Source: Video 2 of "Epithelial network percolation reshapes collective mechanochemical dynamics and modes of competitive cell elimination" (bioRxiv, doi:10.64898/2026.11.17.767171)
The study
The authors use cultured MDCK (dog kidney epithelial) cells to ask how DNA-damaged cells mixed into a normal epithelial sheet affect ERK signalling and cell behaviour. Damage is induced by 1 h in mitomycin C (MMC), a DNA-crosslinking drug, which is then washed out before the cells are reseeded (Day 0). Controls receive DMSO instead.

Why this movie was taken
It shows the MMC-treated cells cultured alone, with no control cells, on Day 2, for comparison with control-only and mixed cultures in another movie. The frames are labelled "MMC solo-culture". The cells express EKAREV-NLS, a FRET biosensor of ERK activity located in the nucleus, so the coloured objects are nuclei and the rest of each cell is not visible. Hue gives the FRET/CFP ratio (ERK activity) and brightness the FRET-channel intensity. The colour bar is not in the frames; by the usual convention blue is low and red is high. Single panel, confocal; 50 frames, clock 0 to 490 min, about 10 min apart. Scale bar 100 µm.

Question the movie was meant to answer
What does ERK activity look like across space and over time in a culture made only of MMC-treated cells?

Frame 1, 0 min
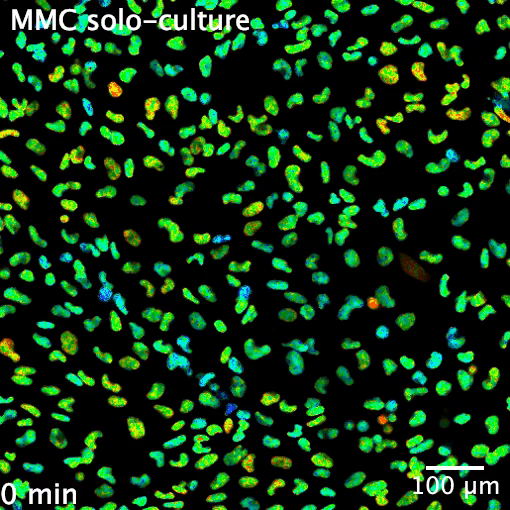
These are MDCK epithelial cells, all exposed to mitomycin C two days earlier. The drug crosslinks DNA strands and stalls replication, and in other work this activates checkpoint signalling that halts the cycle or, if damage is too great, kills the cell. ERK is the kinase at the end of the EGFR–Ras–Raf–MEK pathway. When it phosphorylates EKAREV-NLS, the sensor folds and FRET rises, so each nucleus reports its cell's own ERK activity. The sensor also answers to CDK1, so its ratio rises just before mitosis without ERK [PMC8548211]. In healthy migrating MDCK sheets, EGFR ligands carry ERK activation from cell to cell as travelling waves [PMC8548211]. With no undamaged cells present, the movie asks what damaged cells do by themselves.

At the start, most cells sit near the middle of the usual ratio scale. That is low for MDCK: the DMSO-only sheet in the companion movie sits clearly higher on what is described as the same scale. Scattered cells and small groups, notably toward the upper right, are higher, and some are lower, but no front or ring crosses the sheet. Nuclei vary widely in size, and many are bent or lobed, consistent with damage and faulty division, though overlapping nuclei could mimic some of this. A few small, round, compact nuclei probably belong to dying or extruding cells, and their extreme ratios may not report ERK faithfully. One frame cannot distinguish steady activity from pulses.

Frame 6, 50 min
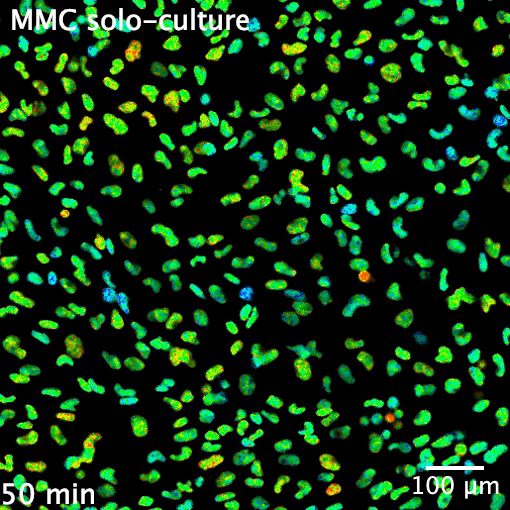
ERK activity is now clearly changing within cells, but it is doing so locally. Cells in the upper-right group that began high have mostly fallen to intermediate or low activity, already by 30 min, while a loose patch in the upper left has become more active and peaks around 40 min. These shifts over tens of minutes point to pulses, with activation followed by negative feedback or phosphatase action. Damaged cells therefore still signal dynamically, but no continuous front links the two regions, so neighbour-to-neighbour relay is not established.

One spread cell right of centre begins with faint sensor filling a cell-sized area at a high ratio. The ratio falls through intermediate at 20 min to low at 30 min, just as the sensor gathers into several dim nuclear bodies. Because CDK1 raises this sensor's ratio in mitosis, the order fits a cell leaving mitosis without dividing: CDK1 falls, then envelopes form around scattered chromosomes. Nuclear rupture and death could also scatter and dim the sensor. Some compact round bodies keep extreme ratios while shifting position, supporting loosely attached dying or extruded cells.

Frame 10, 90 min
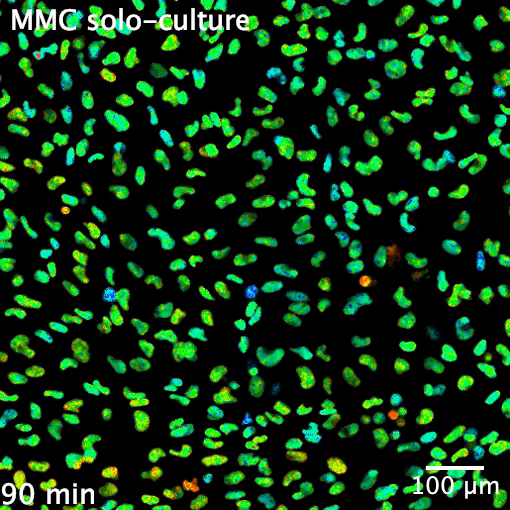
The upper-left patch has completed a pulse: its cells became active from about 30 min and most are back to intermediate or low ERK activity by 80–90 min. Nuclei remain in place as the ratio falls, so negative feedback or phosphatases have probably switched the pathway off within living cells. Meanwhile, cells along the lower edge have become active in a staggered order, first near the middle of the edge by 50–70 min and then farther left by 80–90. Quieter cells lie between them, so this is not a continuous front; short-range ligand release or loosely timed independent pulses both fit.

Right of centre, the dim nuclear bodies from the earlier spread cell abruptly change from low to very high ratio between 60 and 70 min and stay faint and ragged. If the cell slipped out of mitosis, these are misshapen micronuclei in which kinase activity has returned; if it is dying, the jump reflects fragmentation and a failing sensor. Nothing here separates the two. The cells bordering these bodies show no ring of ERK activation through 90 min.

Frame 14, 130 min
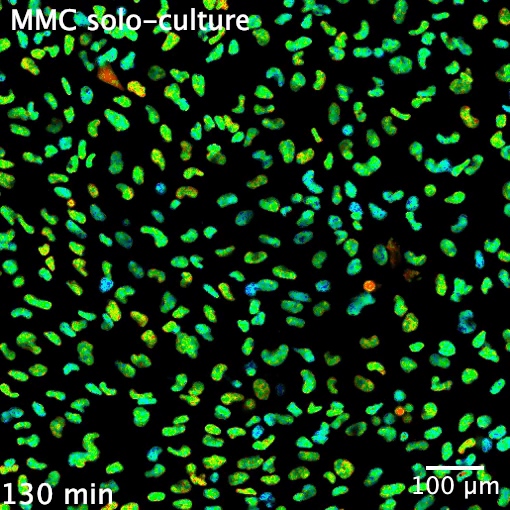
Local ERK pulses keep starting and ending without joining into a front. Most of the lower-edge cells that were active at 90 min have relaxed to intermediate activity, so their pulse, like the upper-left one, lasted tens of minutes. Cells across much of the upper part of the sheet dip low around 100–110 min and partly recover by 130. Scattered cells in the left-centre are now higher, as is a small group between the remains right of centre and the round bodies below them. Cells beside the remains still show no ring.

In the upper left, another cell has lost nuclear confinement of the sensor. Its nucleus has a high ratio at 90 min and a higher one at 100, then gives way by 110 to a wedge-shaped, cell-sized high-ratio signal that persists to 130. A rise just before the sensor escapes is what CDK1 does to this sensor at mitotic entry [PMC8548211], so mitotic envelope breakdown is plausible. The cell shows no obvious rounding, which leaves nuclear rupture in a failing cell possible. One adjacent nucleus is higher by 120–130 min, but its neighbours stay low, too little to establish signalling from this cell.

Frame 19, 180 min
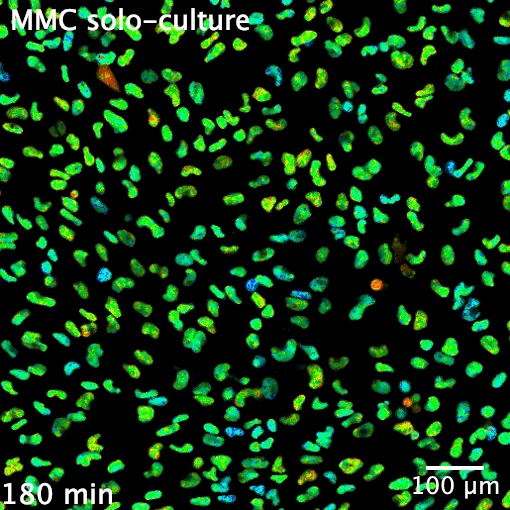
Damaged cells keep firing ERK pulses individually, and some now pulse more than once. Below the remains right of centre, one large nucleus is active at 130–140 min, relaxes by 150–160 and is active again by 180, so negative feedback appears to reset the pathway within about 40 min. A bent nucleus nearby dips to low activity around 150 min and recovers by 170, while most neighbours do not follow. Activity has subsided in the left-centre cells and appeared in scattered upper-centre cells, with no front between them.

Short-range signalling remains possible: an elongated nucleus in the lower centre is active from about 160 min and a close neighbour joins at 180, though chance could explain one pair. Around the round bodies, one adjacent cell pulses at 140–150 min and another at 170–180, not as a ring.

The upper-left cell still shows high-ratio, cell-wide signal after 70 min, without obvious rounding or division. A long mitotic arrest fits, because CDK1 that stays on would keep the ratio high and the envelope open; unrepaired nuclear rupture remains the alternative.

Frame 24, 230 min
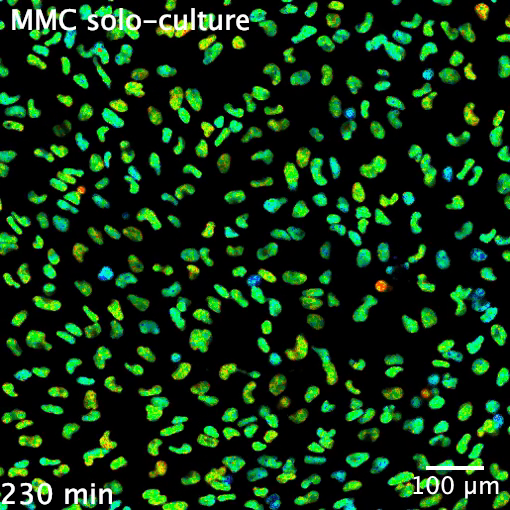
ERK pulses still arise in single cells or small neighbourhoods and end without a travelling front. Several active upper-centre cells relax, while isolated cells near the upper-right edge become active by 230 min. In the lower centre, a bent nucleus beside the persistently active elongated one turns on by 200 min and stays high, which modestly strengthens the case for short-range signalling.

The remains right of centre lose their high ratio around 190–210 min and become small, low-ratio fragments, suggesting further nuclear fragmentation. One bordering cell pulses at 210–220 min and relaxes by 230. That timing could reflect a local cue, but its neighbours do not follow as a ring.

In the upper left, the cell-wide signal is still spread at 200 min but its ratio has begun to fall. By 210 min an elongated nuclear body lies there, and by 230 its ratio is low. The ratio drops as the sensor gathers, the order seen in the spread cell at the start, so exit from a roughly 100 min mitosis without division is the likeliest reading. Loss of the cell with a neighbour's nucleus moving in is still possible.

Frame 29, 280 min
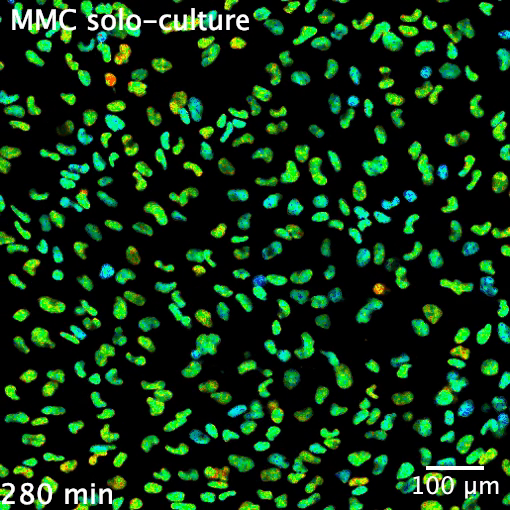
ERK pulses continue to start and end locally, and one broader patch has appeared. Cells in the lower left become active from about 240 min, and activity is still elevated there at 280, with the most active cells shifting along the edge toward the middle. Inactive cells interrupt this sequence, so it is at most a hint of slow, short-range relay. A region just right of the sheet's centre, by contrast, stays low from about 250 min.

One cell beside the lower-right round bodies keeps low ERK activity through 270 min, then is high by 280, so the pathway can switch on within one 10 min interval. Cells next to it do not jump with it. In the lower centre, a large nucleus loses activity by about 250, then the bent nucleus by 260 and the elongated one by about 270. Staggered decay suggests each cell shuts off on its own schedule.

In the upper left, the elongated low-ratio nucleus gives way to a compact, very high-ratio round body between 270 and 280. This is probably death by nuclear condensation soon after a failed mitosis; its ratio may not report ERK. A nearby active cell was already elevated by 250, so it cannot be a response, and no ring surrounds the body yet.

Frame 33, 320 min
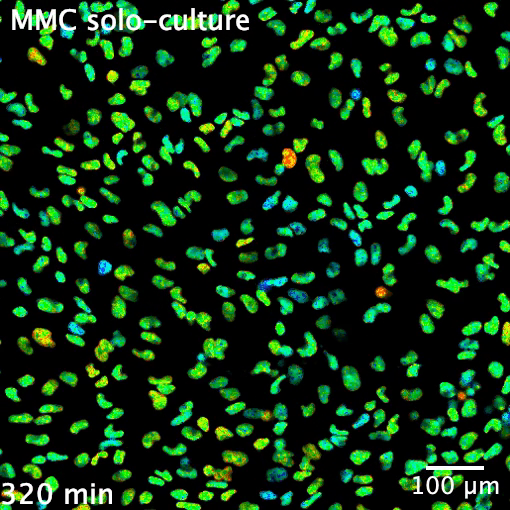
Damaged cells tend to switch ERK on somewhat faster than they switch it off. Near the lower-right round bodies, one low-activity nucleus becomes active between 280 and 290 min, as does another farther left, and both then relax over about 30 min. A typical pulse in this sheet rises mostly within 10 min and is largely gone 20 min after its peak. Fast phosphorylation followed by gradual feedback and phosphatase action would produce this shape. Pulses in the DMSO-only sheet have much the same profile, so damage seems to leave the single-cell pulse mechanism intact. Other cells turn on by 300–310 min in the upper centre, upper left and left, with no front between them. The lower-left patch stays raised until about 310, while the region right of the sheet's centre remains low.

Two adjacent nuclei right of centre offer another hint of short-range signalling: one is already active at 280, its partner rises by 290–300, and both relax by 320. In the upper centre, one nucleus jumps to a very high ratio between 310 and 320. ERK activation, CDK1 acting on the sensor before mitosis, and early death all remain possible.

The condensed upper-left body stays compact while its ratio declines. Its active neighbour has relaxed and no ring has formed after about 40 min.

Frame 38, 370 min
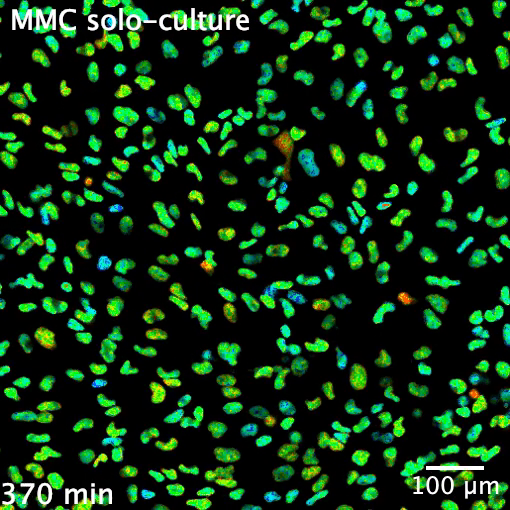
The strongest local burst of ERK activity so far appears around a cell that is probably entering mitosis. In the upper centre, the nucleus with the very high ratio stays high through 330 min and loses sensor confinement by 340, leaving a faint high-ratio signal that fills a wedge-shaped cell through 370. A high ratio before envelope breakdown fits CDK1 acting on the sensor [PMC8548211] and repeats the upper-left sequence. Yet the cell neither visibly rounds nor divides, so mitosis has probably stalled; rupture remains possible.

About half of the 14 nuclei within 90 µm are active at 330–340 min, against 3 of 13 at 320, and the neighbourhood is quiet again by 360. The large cell beside it leads at 330, with several cells below and to the right following at 340–350. The burst begins before the envelope opens but after the central nucleus changed at 320, so a ligand or a shape change during mitotic entry could have triggered it; a shared pulse that merely included this cell is also possible. It is a patchy cluster rather than a closed ring, and it does not travel on.

Elsewhere, the low-activity central region partly recovers as cells switch on at different times, including one right of centre by 360 whose close neighbours stay lower.

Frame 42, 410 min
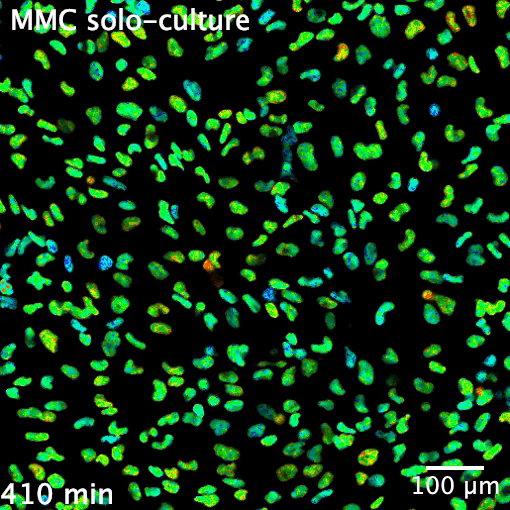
The stalled upper-centre cell now looks like one leaving mitosis without dividing. Its sensor ratio stays high through 380 min, falls to intermediate at 390–400 and is low by 410, while the sensor remains spread through the cell. Falling CDK1 activity and phosphatase action could reset the sensor before nuclear import resumes, as in mitotic slippage. No clear nucleus has re-formed, however, and kinase failure in a dying, ruptured cell would also fit. The large neighbour recovers to intermediate ERK activity from 380 min, without a ring of response.

Near the centre of the sheet, a cell that reached a high ratio by 370 shows a second, faint pool of high-ratio sensor beside its compact nucleus from 380 to 410 min. Sensor leaking through a ruptured envelope would look like this, as would a dying cell lifting out of focus.

Away from these cells, pulses are scattered and the sheet is slightly quieter than average; at 370–400 min neighbours are barely more alike than chance would make them. A bilobed nucleus in the upper right peaks around 390 and declines by 410, while two adjacent cells nearer the top edge are active at 400–410. Right of centre, a compact, high-ratio body moves against a nucleus whose ratio rises modestly by 400. The next neighbour does not follow, so contact-linked signalling remains a guess.

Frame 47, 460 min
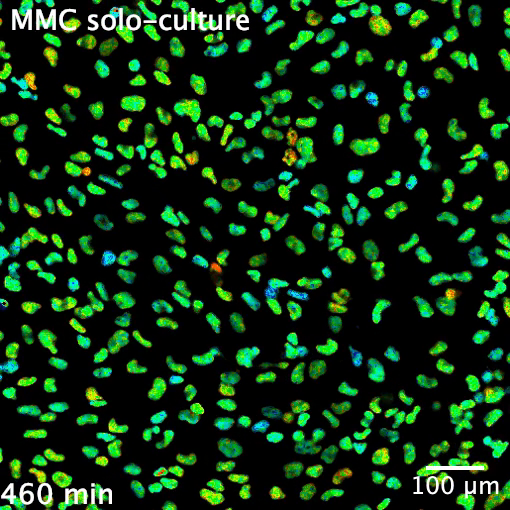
ERK activity rises again over a broad loose patch in the upper left, from about 420–430 min, reaching nearly the level of that region's first pulse at 30–50 min. Its cells turn on in scattered fashion over 20–30 min and no front leaves the patch, so the same neighbourhood has been recruited twice without starting a wave.

The stalled upper-centre cell re-forms nuclear bodies, favouring mitotic slippage. Its spread, low-ratio sensor gathers into small bodies by 430 min, and these are strongly high-ratio by 440 and stay so as two lobed bodies at 460. Envelopes closing around unsegregated chromosomes would produce such fragments, and the jump may be renewed kinase activity; apoptotic fragmentation with unreliable sensor remains possible. The cell right of centre early in the movie also went from low to very high ratio about 40 min after its sensor gathered, so this may be a common sequel of failed mitosis here. The large neighbour stays intermediate, with no clear ring of response.

One large lower-right nucleus switches on by 420 min and relaxes to low activity by 460. Just right of centre, one nucleus is active at 430 and its touching partner rises by 450–460, another hint of short-range signalling. The nucleus touching the compact body farther right relaxes by 430 despite continued contact, weakening the contact guess.

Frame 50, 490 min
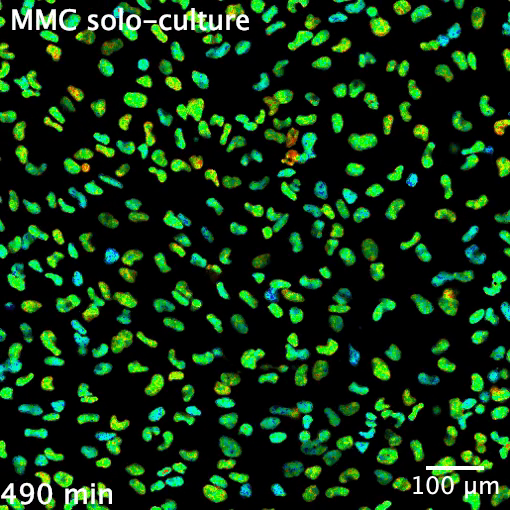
Damaged cells finish the movie still firing local, repeated ERK pulses. The large lower-right nucleus that had relaxed by 460 min switches on again between 470 and 480, about an hour after its previous activation, while the narrow low-activity nucleus beside it does not follow. Just right of centre, another elongated nucleus goes from low to higher activity by 470. Shutoff can be quick: farther right, a bean-shaped nucleus brightens at 470 and is low by 490. The touching pair also relaxes. The upper-left patch stays raised through 480–490 as different cells take turns, including a tight cluster at the left that turns on together at 460–470 and relaxes by 490.

The upper-centre lobed bodies remain high-ratio for 50 min, longer than most pulses here, so sensor failure or death remains as plausible as renewed ERK after slippage. Near the centre, the cell that showed a faint second pool of sensor at 380–410 min had regained a more ordinary ratio by 430–450. It turns high and spreads again from 460, and little is left by 490. Repeated envelope rupture before death is a good guess. No ring of ERK activity surrounds it.

Over 490 min, this culture shows largely asynchronous pulsing, with weak short-range coupling, but no clear travelling wave.

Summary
Each nucleus reports its own cell's ERK activity, which the EGFR–Ras–Raf–MEK pathway raises and negative feedback and phosphatases probably lower. Two days after mitomycin C, the sheet stays near the middle of the ratio scale throughout, which is lower than the DMSO-only sheet. On this base, cells pulse locally, mostly rising within 10 min and relaxing within about 20 min of the peak. Many pulse more than once. Loose patches also appear: upper left at 30–80 and again at 430–490 min, the lower edge at 50–100, the lower left at 240–310, and a short burst in the upper centre at 330–350.

Some cells fail. In an upper-left and an upper-centre cell, the nuclear ratio rises, the sensor then fills the cell for about 70–100 min without visible division, and the ratio falls as it gathers again. The upper-left cell condenses by 280 min and the upper-centre one forms lobed bodies by 440. A third cell, already spread at 0 min, follows the later part of this course. EKAREV also reports CDK1, so the high ratio in these cells is probably mitotic rather than ERK [PMC8548211].

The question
In this MMC-only culture, ERK activity is low, patchy and poorly coordinated, without a travelling wave. Mean activity sits at about 0.47 of the displayed ratio scale and varies by only about 0.03 over 490 min; the DMSO-only sheet averages about 0.59. Damaged cells are not silent: their single-cell pulses are nearly as large and almost as frequent as in the control. What is mainly lost is coordination. ERK changes in nuclei 20–45 µm apart correlate at only about 0.11, against 0.23–0.30 in DMSO, and pulse times show no ordered spread beyond chance, whereas the control does. The clearest patches are at 30–90, 330–350 and 430–450 min, and 370–400 min shows almost no clustering.

The comparison has limits: one field per condition, ratios read from display hue, a scale assumed to be shared, and far fewer, larger nuclei in the MMC sheet. Lower density and wider spacing could weaken relay without any direct effect of damage on ERK. Waves faster or smaller than 10 min sampling can follow would also be missed.

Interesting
1. Damaged cells may enter mitosis, stall and slip out, producing some of the misshapen nuclei. The order of events in the three cells supports this, and two later show an abrupt very high ratio about 40 min after the sensor gathers. Confidence is moderate; the lack of visible rounding leaves rupture possible. Test with H2B, nuclear-envelope and caspase reporters, CDK1 inhibition, and the CDK1-insensitive sensor EKARrEV.

2. One probable mitotic entry came with a burst: about half the nuclei within 90 µm were active at 330–340 min, more than at 99% of random places and times, and none of the other failing cells showed it. In MCF10A sheets, apoptotic cells send radial ERK waves to healthy neighbours through metalloproteinases and EGFR [PMC11308913]. Damaged cells may sense or pass on such a cue only occasionally, so it stops after a cell or two. Confidence is low, with one positive case. Test by laser-killing single cells in MMC and DMSO sheets, and by adding EGF.

3. Pulses survive but coordination is weak, so the lesion probably lies in passing the signal on rather than in the ERK pathway itself. Confidence is moderate. Test by comparing MMC cells with equally sparse, undamaged, growth-arrested cells, and by blocking EGFR or ADAM17 to see whether the residual neighbour correlation disappears.

